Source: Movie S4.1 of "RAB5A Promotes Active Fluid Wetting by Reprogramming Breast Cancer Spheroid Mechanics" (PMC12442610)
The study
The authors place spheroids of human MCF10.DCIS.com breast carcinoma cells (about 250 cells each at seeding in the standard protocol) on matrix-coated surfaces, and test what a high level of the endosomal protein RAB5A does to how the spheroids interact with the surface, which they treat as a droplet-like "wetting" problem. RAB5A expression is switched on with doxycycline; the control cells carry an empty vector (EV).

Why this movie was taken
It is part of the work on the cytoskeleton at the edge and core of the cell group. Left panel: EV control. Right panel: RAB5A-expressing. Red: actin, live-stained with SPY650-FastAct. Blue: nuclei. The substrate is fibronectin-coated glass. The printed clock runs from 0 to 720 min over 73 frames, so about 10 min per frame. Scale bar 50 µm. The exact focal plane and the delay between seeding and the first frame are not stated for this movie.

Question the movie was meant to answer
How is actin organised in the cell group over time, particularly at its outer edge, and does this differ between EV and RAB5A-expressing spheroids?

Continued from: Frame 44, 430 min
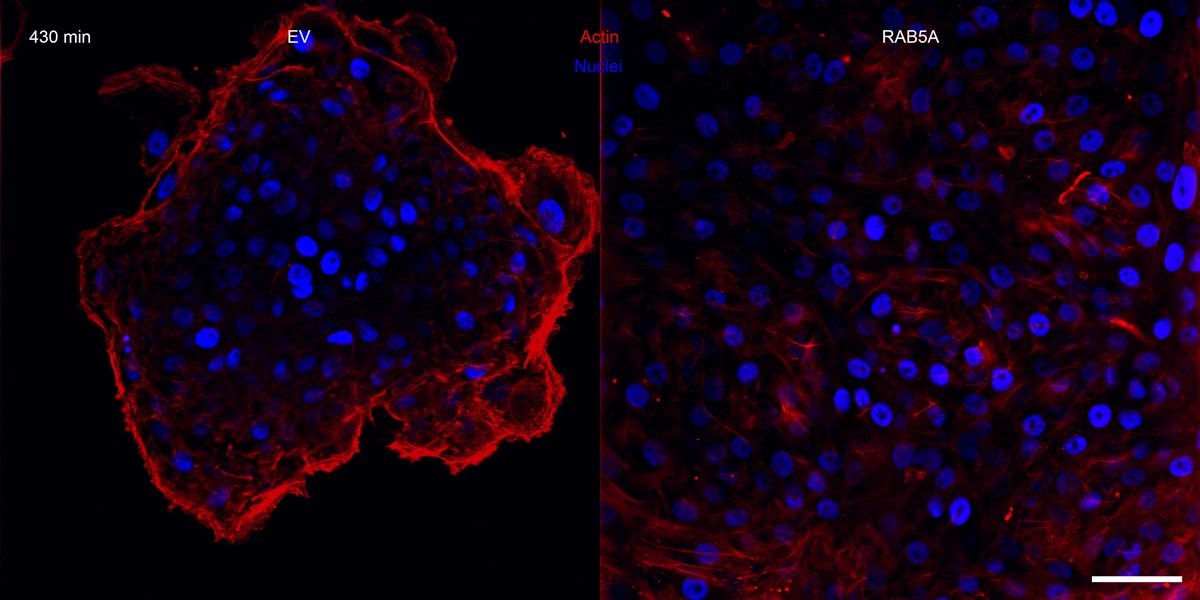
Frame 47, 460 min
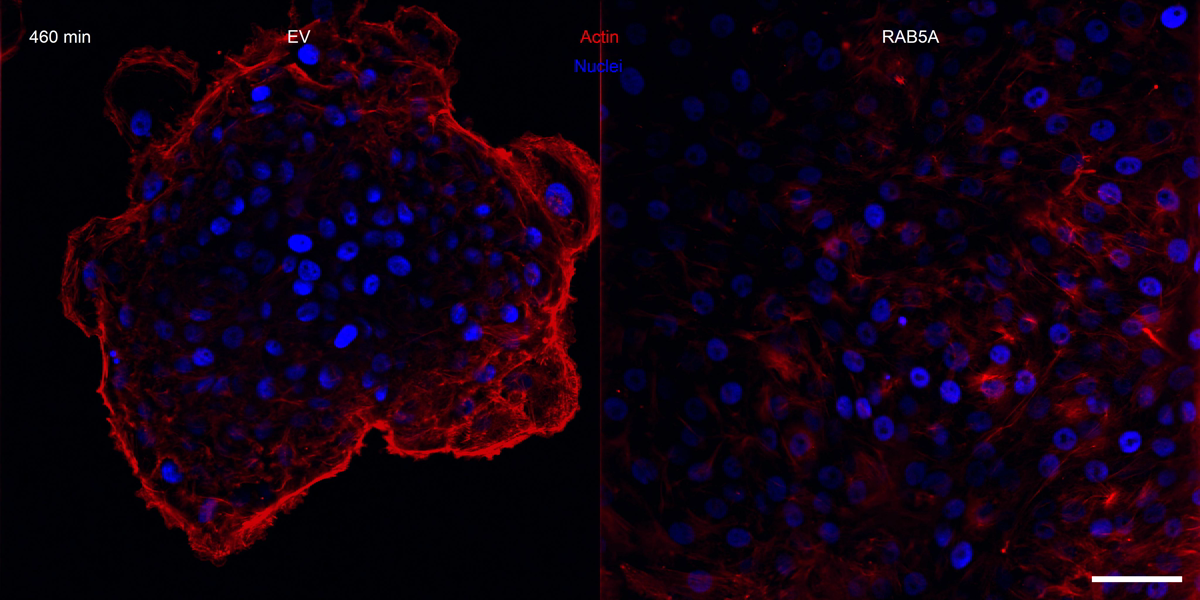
The RAB5A sheet is still stretching from within. Central nuclei shift only about 5–8 µm, while those to the right and below move 20–25 µm outward, and spacing grows by about 9% sideways and 10% from top to bottom in 30 min. This is about 3% per 10 min in both directions, so the sheet now expands evenly. The thick actin bar on the right shortens and travels with its neighbours, as expected if it is cortical or junctional in moving cells. By 450 min a fine strand spans several cells, perhaps bundles linked across junctions under tension, and a new actin patch flares beside a central nucleus by 460.

EV cells now push past their cable. A left-edge cell spreads a broad, rounded protrusion by 450 min, and an upper-left cell inflates its actin arc into a loop again as its nucleus moves about 15 µm outward. The lower-right lobe merges further, reducing its notch to a shallow dent beneath a straighter cable. EV nuclei separate by about 5% sideways but hardly at all from top to bottom, so its interior takes some part in the spreading along with the edge.

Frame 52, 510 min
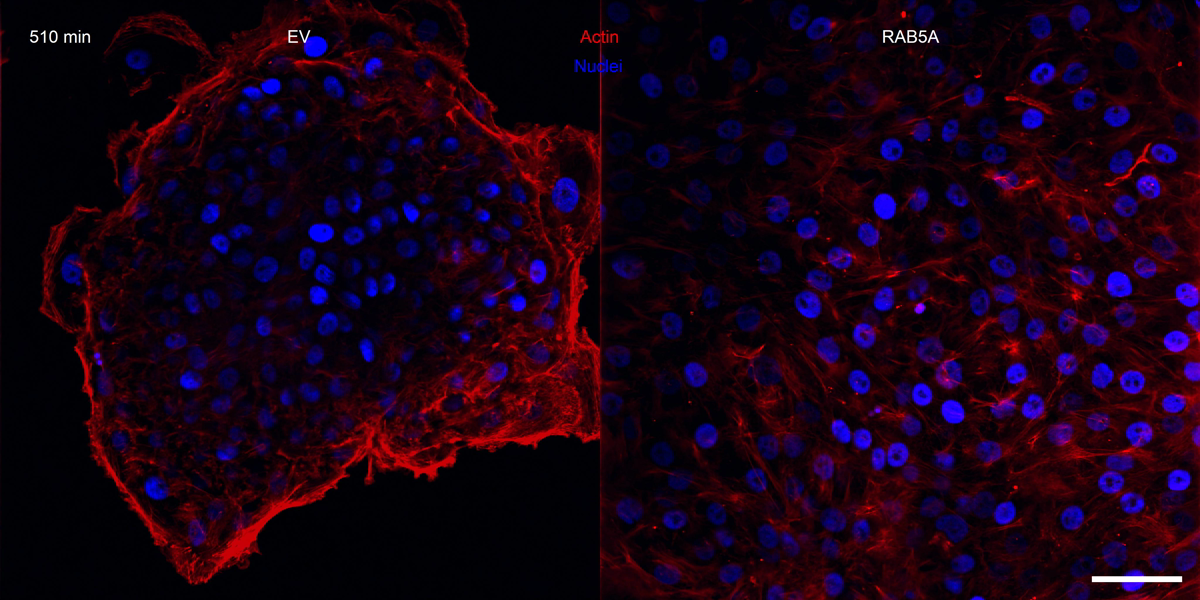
The RAB5A sheet is still stretching from within. A nucleus near the centre shifts about 11 µm while one to its lower right travels about 34 µm; across the sheet, spacing grows by about 17% from top to bottom and 14% sideways in 50 min, close to recent rates. The thick actin bar leaves the field by 500 min. Cells to the upper right build a strand that becomes bright and branched, probably bundles joined under tension. An S-shaped fibre at the lower right flares at 480 and disperses by 510. Both labels brighten at 510, so wider actin assembly is uncertain.

EV cells are escaping their cable. The looped upper-left cell moves its nucleus about 36 µm outward, and a neighbour spreads a fresh arc behind it. The left-edge cell advances about 10 µm, and the lower-right lobe reaches the field edge. At the dent, actin strands converge into a star-like knot, perhaps a tension anchor. EV's core nuclei separate by about 5%, so its interior still stretches, at roughly a third of the RAB5A rate.

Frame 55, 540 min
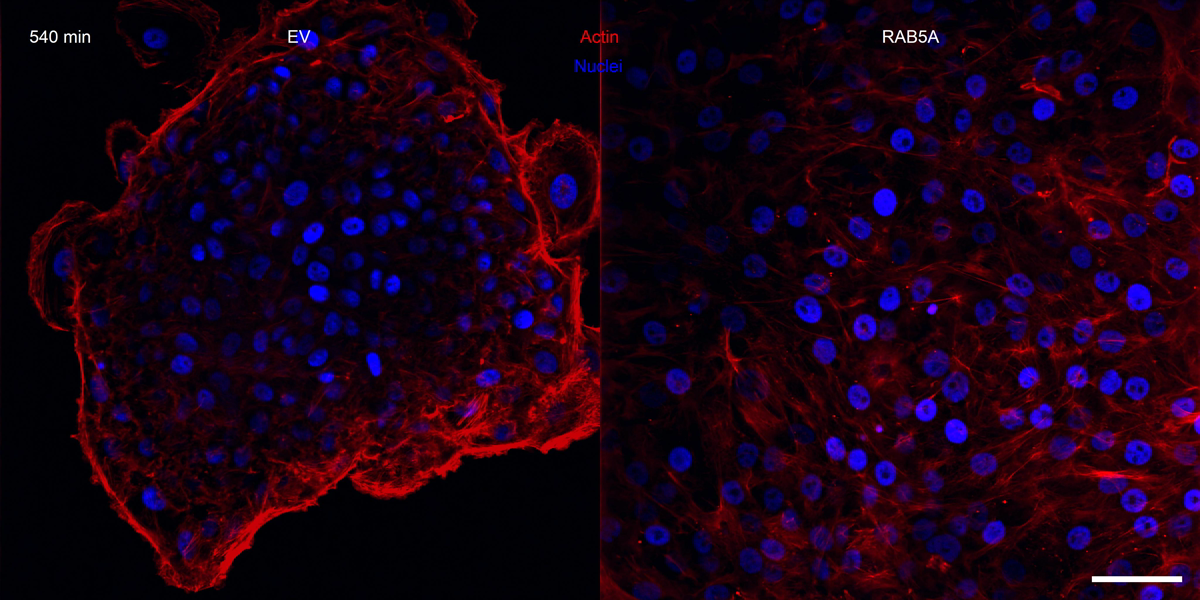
The RAB5A sheet is still stretching from within, but somewhat more slowly. A bright central nucleus hardly moves, while one below it shifts about 11 µm outward. Spacing grows by about 7–8% in both directions in 30 min, roughly 2.5% per 10 min compared with about 3% before, perhaps as cells approach a fully flattened state. Inner actin turns over at two speeds: star-like foci disperse within 10–20 min, whereas a bundle near the lower right sharpens by 520 and persists, as expected of a loaded stress fibre. The branched upper-right strand breaks down to a short remnant.

EV cells keep bulging beyond their cable. The upper-left cell's nucleus travels about 15 µm more, the left-edge protrusion advances slightly, and a right-hand cell rounds into its own actin-lined lobe, opening a gap below it. The star-like knot at the dent is gone as the lobe beside it pushes about 13 µm outward, so it was a transient convergence rather than the lasting anchor I suggested.

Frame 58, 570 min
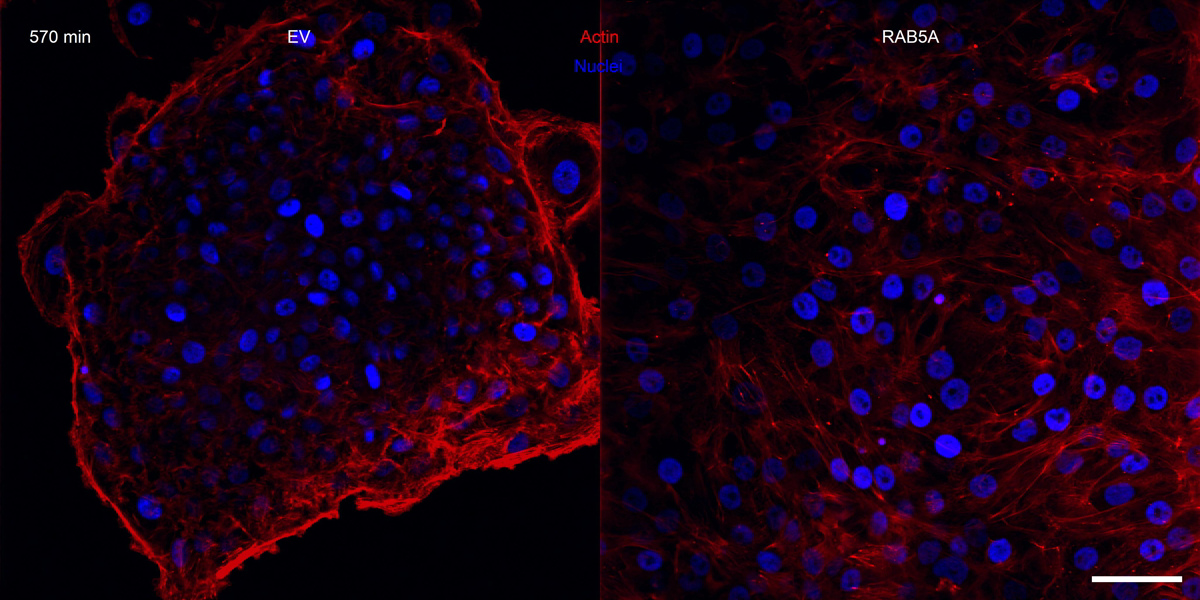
The RAB5A sheet stretches more slowly again. Its nuclei separate by about 6% from top to bottom and 4–5% sideways in 30 min, less than in the last interval, as expected if the cells are nearing full flattening or the pull from the unseen margin is weakening. Inner cells shift from short, dense assemblies toward longer actin arrays. The lower-right bundle thins by 550 min and is lost among long, curved parallel fibres by 570, so it was not the lasting stress fibre I proposed. Similar fibres now fan out at the lower left, and others loop around an actin-poor gap in the upper core, as expected if basal bundles align with local tension. Star-like foci near the right-hand nuclei flare at 550 and fade.

In EV, core nuclei separate by about 3–5%, now not far behind RAB5A. The dent nearly disappears as the lower-right lobe merges with the body, leaving a small nick in a straight, actin-rich margin, perhaps smoothed by cable tension. Outside the cable, the upper-left cell's nucleus moves another 15 µm outward, while the left-edge protrusion gains about 7 µm.

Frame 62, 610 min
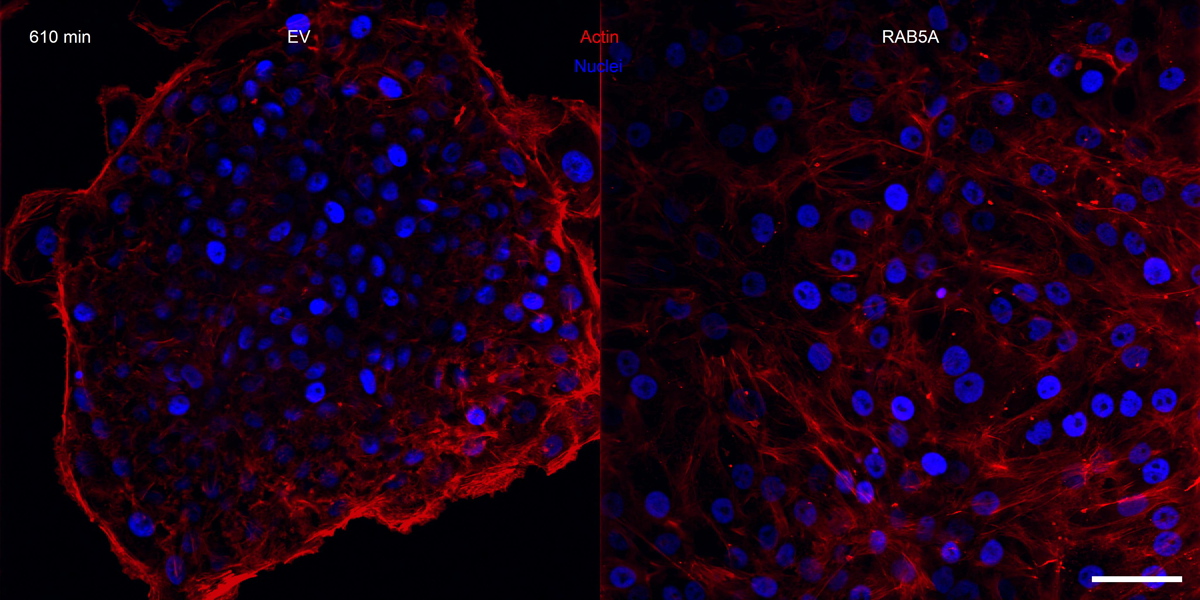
The RAB5A sheet has slowed to a gentle, nearly even stretch. Its nuclei separate by about 4–5% from top to bottom and 3% sideways in 40 min, roughly 1% per 10 min, perhaps because the cells are now almost fully flattened. Inner actin is partly stable: the lower-left parallel fibres persist and strengthen toward the core, and a hooked bundle stays beside an upper-right nucleus, while a streak near the centre flares at 590 and disperses. Fibres aligned for 40 min probably bear load, though tension is not shown.

EV's core nuclei separate by about 5%, so its interior now stretches at least as fast as the part of the RAB5A sheet still in view. EV cells also push out the lower margin by about 12 µm, first as a rounded lobe by 580, then as a broader, frayed edge that absorbs the nick. Farther right, the edge gains less. The left cable advances about 8 µm, almost as far as the protruding cell outside it, so the belt itself yields. The right-hand outer cell moves its nucleus about 9 µm and fills its lobe with actin.

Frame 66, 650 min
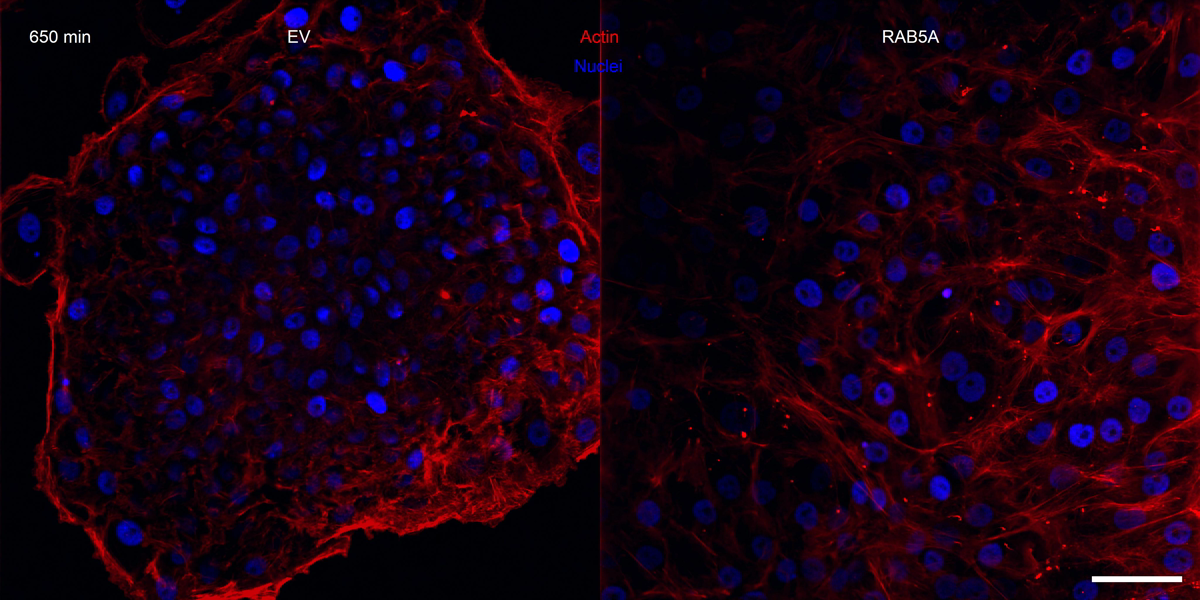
The RAB5A sheet is still stretching gently: its nuclei separate by about 5% sideways and 2–4% from top to bottom in 40 min. Its inner actin is reorganising into long arcs. By 650 min, curved bundles bend around a central cluster of nuclei, including a close pair that barely moves, perhaps linking tension across several cells. A star flares above them at 630 and disperses by 640, and the hooked bundle is lost. Some lower-left fibres fade, leaving puncta, but nuclei dim there too, so focus may contribute.

EV cells advance the middle of the lower margin by about 13 µm as a broad, serrated actin fringe, now closer to a lamellipodium than earlier spikes. Behind it, a branched actin cluster strengthens from 620 and persists, possibly a contractile node. The left cable yields by about 10 µm as its outer cell's nucleus moves similarly. EV core nuclei separate by about 4% from top to bottom and 6% sideways, so its interior and belt are expanding together.

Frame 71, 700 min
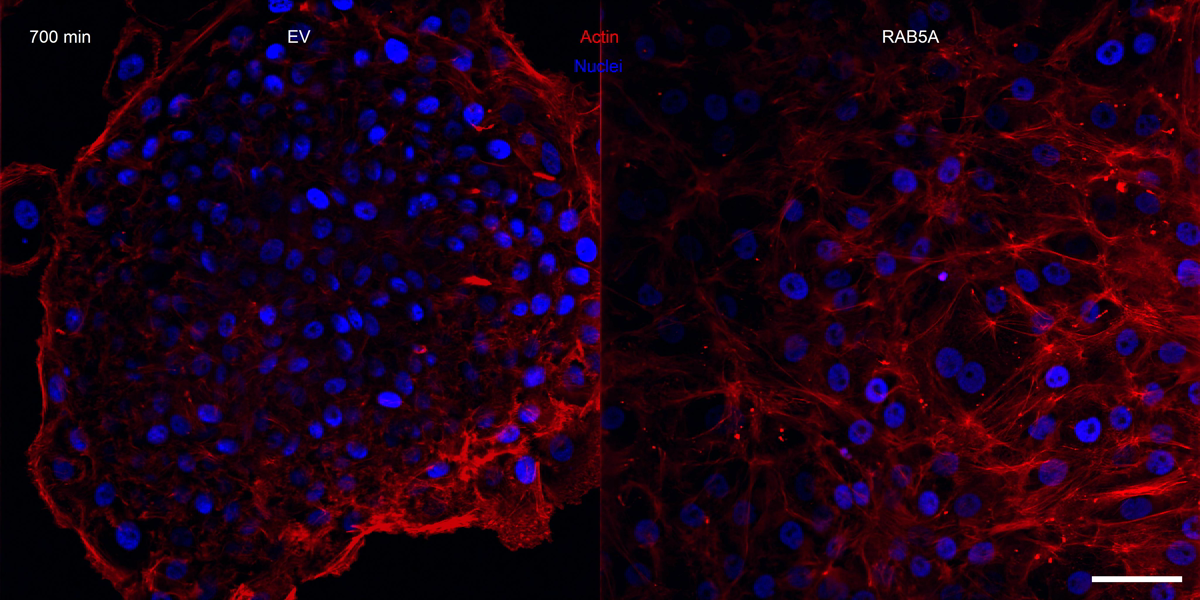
EV cells now build a true lamellipodium with a cable behind it. By 670 min the lower-right margin spreads a broad, thin fan dotted with actin puncta. It gains 20–30 µm by 700 with radial fibres behind its front, while the margin beside it barely moves. The branched cluster I read as a local node lengthens by 680 into a thick strand running inside two outer cells, one of whose nuclei moves about 16 µm outward. This resembles the early RAB5A edge, so my repeated contrast of broad fans with EV spikes now looks more like delayed or rare protrusion than an inability to protrude. The left cable yields only about 5 µm, yet core nuclei separate by about 6% in both directions.

The RAB5A sheet stretches mainly sideways: nuclei separate by about 7% from left to right and only 2–4% from top to bottom in 50 min. The long arcs partly break into a denser mesh with star-like convergences, probably linked contractile fibres redistributing tension. The central nuclear pair hardly moves.

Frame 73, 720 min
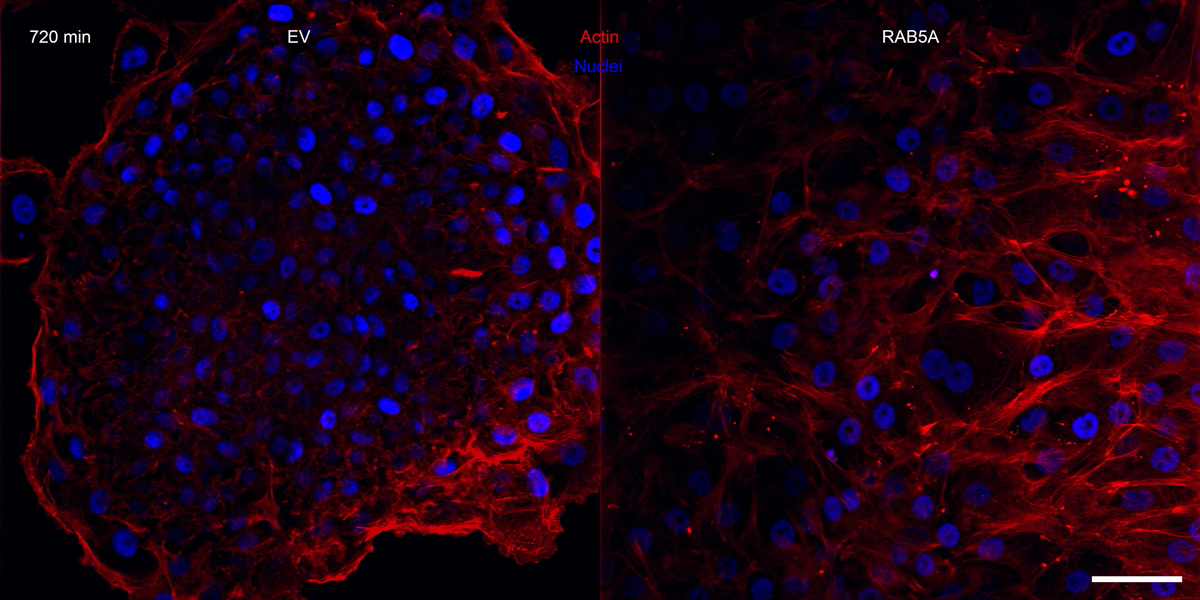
RAB5A follower cells are reorganising star-like actin foci into longer bundles. The two stars flanking the central nuclear pair spread or break up by 710 min and are gone by 720, while thick bundles strengthen nearby, skirting an actin-poor area around the pair. Such turnover suggests contractile fibres realigning with tension, though myosin and force are not shown. The pair, perhaps one flattened binucleate cell, shifts about 6 µm together with neighbours to its left; left and right nuclei separate by only about 3%.

EV cells keep their lamellipodium, but its front slows to roughly 7 µm in 20 min. Behind it, the thick strand becomes more compact as an outer nucleus moves about 10 µm outward, consistent with a cell following its own protrusion.

The movie ends with EV still densely packed and largely cable-bounded, and RAB5A a flatter sheet with widely spaced nuclei. Since the RAB5A edge left view by 330 min, late edge actin cannot be compared.

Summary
Each spheroid spreads because edge cells push and pull on fibronectin while junctions and actin cables hold the group together. At 0 min both footprints span about 110 µm, but EV cells are rimmed by actin bundles while RAB5A cells extend lamellipodia. By 10–20 min RAB5A cells also carry a perimeter ring, with radial fibres running to it from outer cells. The ring widens almost unbroken to at least 310 µm by 230 min, while many nuclei enter the imaged plane, probably as upper cells settle; the paper's side-view reconstruction of another pair shows RAB5A flattening to a thin sheet by about 300 min while EV stays domed. The edge is out of view by 330 min. Inner nuclei keep separating in all directions, but the rate falls from about 5% per 10 min at 230–290 min to about 1% by 570–650 min, and inner actin shifts from brief foci towards longer bundles. EV spreads more slowly and in lobes, to about 240 µm at 230 min and at least 290 µm at 430 min. An EV edge bundle breaks and recoils at 370–380 min, single cells push past the cable, and a lamellipodium forms around 670 min. EV's interior stretches slowly, about 1% per 10 min, matching the visible RAB5A sheet from about 570 min. Myosin, force and height were not shown in this movie.

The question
Partly answered. Both groups put most actin at the edge and little in the core early on, and both form perimeter cables, so the cable is not specific to either. RAB5A cells add broad lamellipodia with radial fibres from 0 min and expand their ring quickly (0–250 min). EV cells keep a ragged, spiky, lobed rim (0, 230 and 380 min), and their broad fan comes only late (670–720 min), so the difference may lie in timing or frequency. Later, RAB5A cells form widespread interior bundles while EV remains densely packed (570 and 720 min), but late edges cannot be compared. Other work found that RAB5A makes monolayers of these cells flow and raises cytoplasmic polymerised actin (PMC10156599), which fits the interior bundles. With one spheroid each and an unknown seeding delay, this is illustrative, and brief brightening of the RAB5A view (230, 390, 430 and 510 min) limits comparison of actin levels.

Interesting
1. The RAB5A ring roughly doubles in width between 90 and 230 min while staying nearly continuous. Its cells may add or slide filaments under load, or recruit new cells. The dilation is clear, the mechanism is a guess. Laser cuts, myosin imaging and photobleached marks on the cable would separate these. The spontaneous break in the EV edge, with about 30 µm of recoil within 10 min, suggests that such bundles can carry tension.

2. Star-like actin foci flare in RAB5A follower cells far from the edge. Most vanish within 10–20 min, though one lasted from 240 to beyond 330 min and drifted with nearby nuclei. They may be contractile nodes, which I hold with low to moderate confidence because focus varied. Imaging myosin, paxillin and E-cadherin in z-stacks, with and without blebbistatin, would test this.

3. Individual EV cells spread beyond the cable from about 320 min and move their nuclei outside it (430–720 min). The cable may therefore restrain the group without confining every cell, or these cells may have weaker junctions. The escape is clear, its cause is not. Cadherin imaging, a Rac sensor and wider fields with many spheroids would help.

